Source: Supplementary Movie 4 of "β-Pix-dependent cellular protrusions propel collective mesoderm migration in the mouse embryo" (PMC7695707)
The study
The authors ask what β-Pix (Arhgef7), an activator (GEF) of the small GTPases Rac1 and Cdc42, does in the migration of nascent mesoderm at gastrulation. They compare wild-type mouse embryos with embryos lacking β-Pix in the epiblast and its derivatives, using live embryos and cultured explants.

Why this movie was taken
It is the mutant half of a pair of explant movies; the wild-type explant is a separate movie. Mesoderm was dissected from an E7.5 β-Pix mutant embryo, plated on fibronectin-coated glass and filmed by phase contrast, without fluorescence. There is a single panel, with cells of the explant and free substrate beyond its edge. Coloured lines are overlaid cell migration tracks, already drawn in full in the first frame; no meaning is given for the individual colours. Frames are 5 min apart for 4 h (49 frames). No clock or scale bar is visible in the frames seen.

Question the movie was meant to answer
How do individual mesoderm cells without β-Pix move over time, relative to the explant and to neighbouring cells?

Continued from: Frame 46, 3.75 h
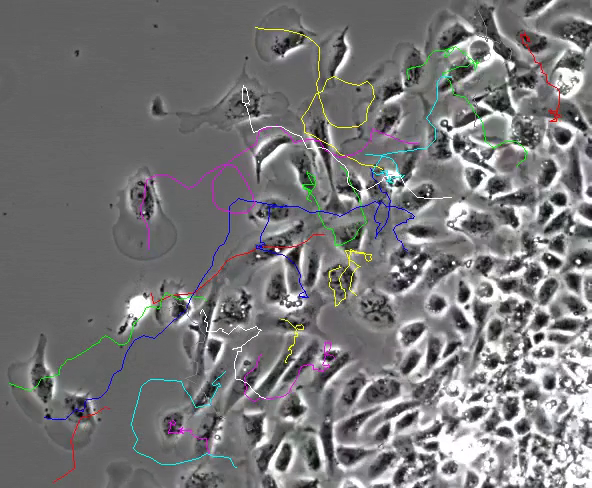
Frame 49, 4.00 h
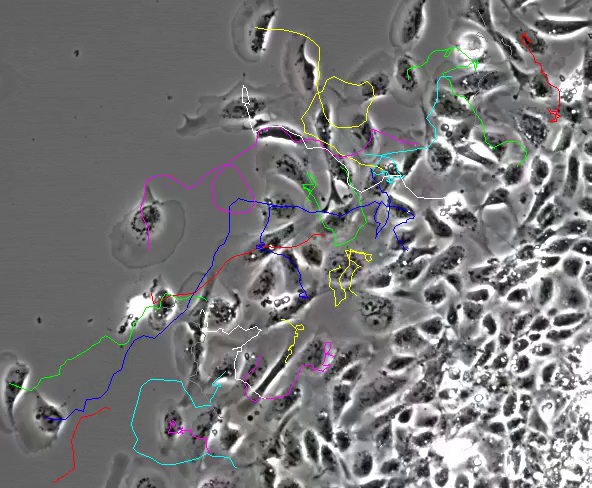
At the end of the movie, the mutant cells turn several re-aimed fronts into movement. The large upper-margin cell's body moves into the lamella at its lower end, which then widens around its flanks, so translocation lagged behind re-aiming but did not fail. The leader and follower both advance outward and stay adjacent, again without visible repulsion, as the leader's tail shortens. The former crescent cell glides outward broadside, and the cell behind it follows.

The strider lets go differently: between 3.83 and 3.92 h its distant knob releases and is drawn back into the outward process, yet the body hardly moves. Anchorage of the knob was therefore probably not the main brake on the body. The curved cell behind it straightens and moves up until it lies close against the strider's rear.

Deeper in, one cell rounds by 3.83 h and flattens by 4.00 h, while contacts part and new spaces open.

Over 4 h, these cells keep protrusion, polarity and rear release without β-Pix, but courses often change and local order is brief. The paired wild-type explant, where cells keep nearly straight, parallel outward paths at a closely packed edge, suggests that this weak persistence and coordination is abnormal, although each genotype is represented by one explant.

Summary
Migrating mesoderm cells pull themselves along fibronectin: actin pushes out a lamella, adhesions grip, and contraction brings the body forward once the rear lets go. Here cells without β-Pix still do all of this. At 0.00 h the explant has a crowded core, a layer of spindle-shaped cells and loose edge cells with broad lamellae. By 0.83 h the outermost crescent cell has nearly left the field, and some anchored tails have been withdrawn while another holds until 1.25 h. Edge cells then repeatedly re-aim their fronts: the upper crescent cell turns back toward the explant at 1.33–2.00 h, reverses outward and glides away by 4.00 h. The large upper-margin cell loses its front at 2.00 h, rebuilds it and later travels far outward. The strider, which had been advancing steadily, resolves a split front at 2.33–2.50 h, touches that cell, and from 2.75 h keeps competing protrusions and barely moves. Inside the layer, cells exchange neighbours, contacts part and aligned spindles lose their order within minutes. Other GEFs probably sustain Rac1 and Cdc42 activity.

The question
The cells are motile but individually variable. Some travel far outward, such as the leader and the second follower, which end side by side well beyond the margin at 4.00 h. Others loop, as the upper crescent cell does between 1.33 and 3.08 h, or stall. Even one cell's recent course predicts its next poorly: the large upper-margin cell and the strider exchange roles at 2.50–2.75 h. Neighbours differ in speed and heading, often separate, and keep only brief alignment (2.92–3.25 h). In the paired wild-type explant, by contrast, cells at a closely packed edge move outward on nearly parallel tracks; ten separable tracks have an end-to-end distance of 0.75–0.91 of their path. Mutant tracks range from about 0.8 (the leader) to 0.3–0.4 (the upper crescent cell and a lower-margin track). Loss of β-Pix thus appears to weaken persistence and coordination more than motility. The limits are one explant per genotype, tracks of chosen cells, and mutant tracks that overlap too much for all to be measured. The molecular cause is not reported by phase contrast.

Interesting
1. Several cells rounded and respread without visible daughters. One interior cell did so three times (round at 0.83, 1.58 and about 2.75 h, flat between and by 2.92 h), and the first bright cell settled at 2.08–2.17 h. A wild-type cell in the paired movie rounded, split into two and respread within about 25 min, so ordinary division is recognisable here. Unstable adhesion or failed mitosis could explain the mutant cells. I am fairly sure of the respreading, unsure of the cause. The first follower stayed bright and became irregular by 3.08 h, so it may be dying. Histone, paxillin and death reporters would separate these, compared with wild type.

2. Contact had different outcomes: after touching, the large upper-margin cell travelled on while the strider lost its front and stalled (2.50–2.75 h), but the leader and second follower stayed adjacent and both advanced (3.58–4.00 h). Contact inhibition may be partial or depend on approach angle. Confidence is low with so few encounters. Paired-cell collisions on fibronectin lanes, in both genotypes, would test it.

3. The strider's knob released (3.83–3.92 h) without moving the body. Its brake may lie in adhesions under the body or in rival protrusions. I am confident of the uncoupling, not the cause. Traction force microscopy with a Rac1 biosensor and local photoactivation could tell.

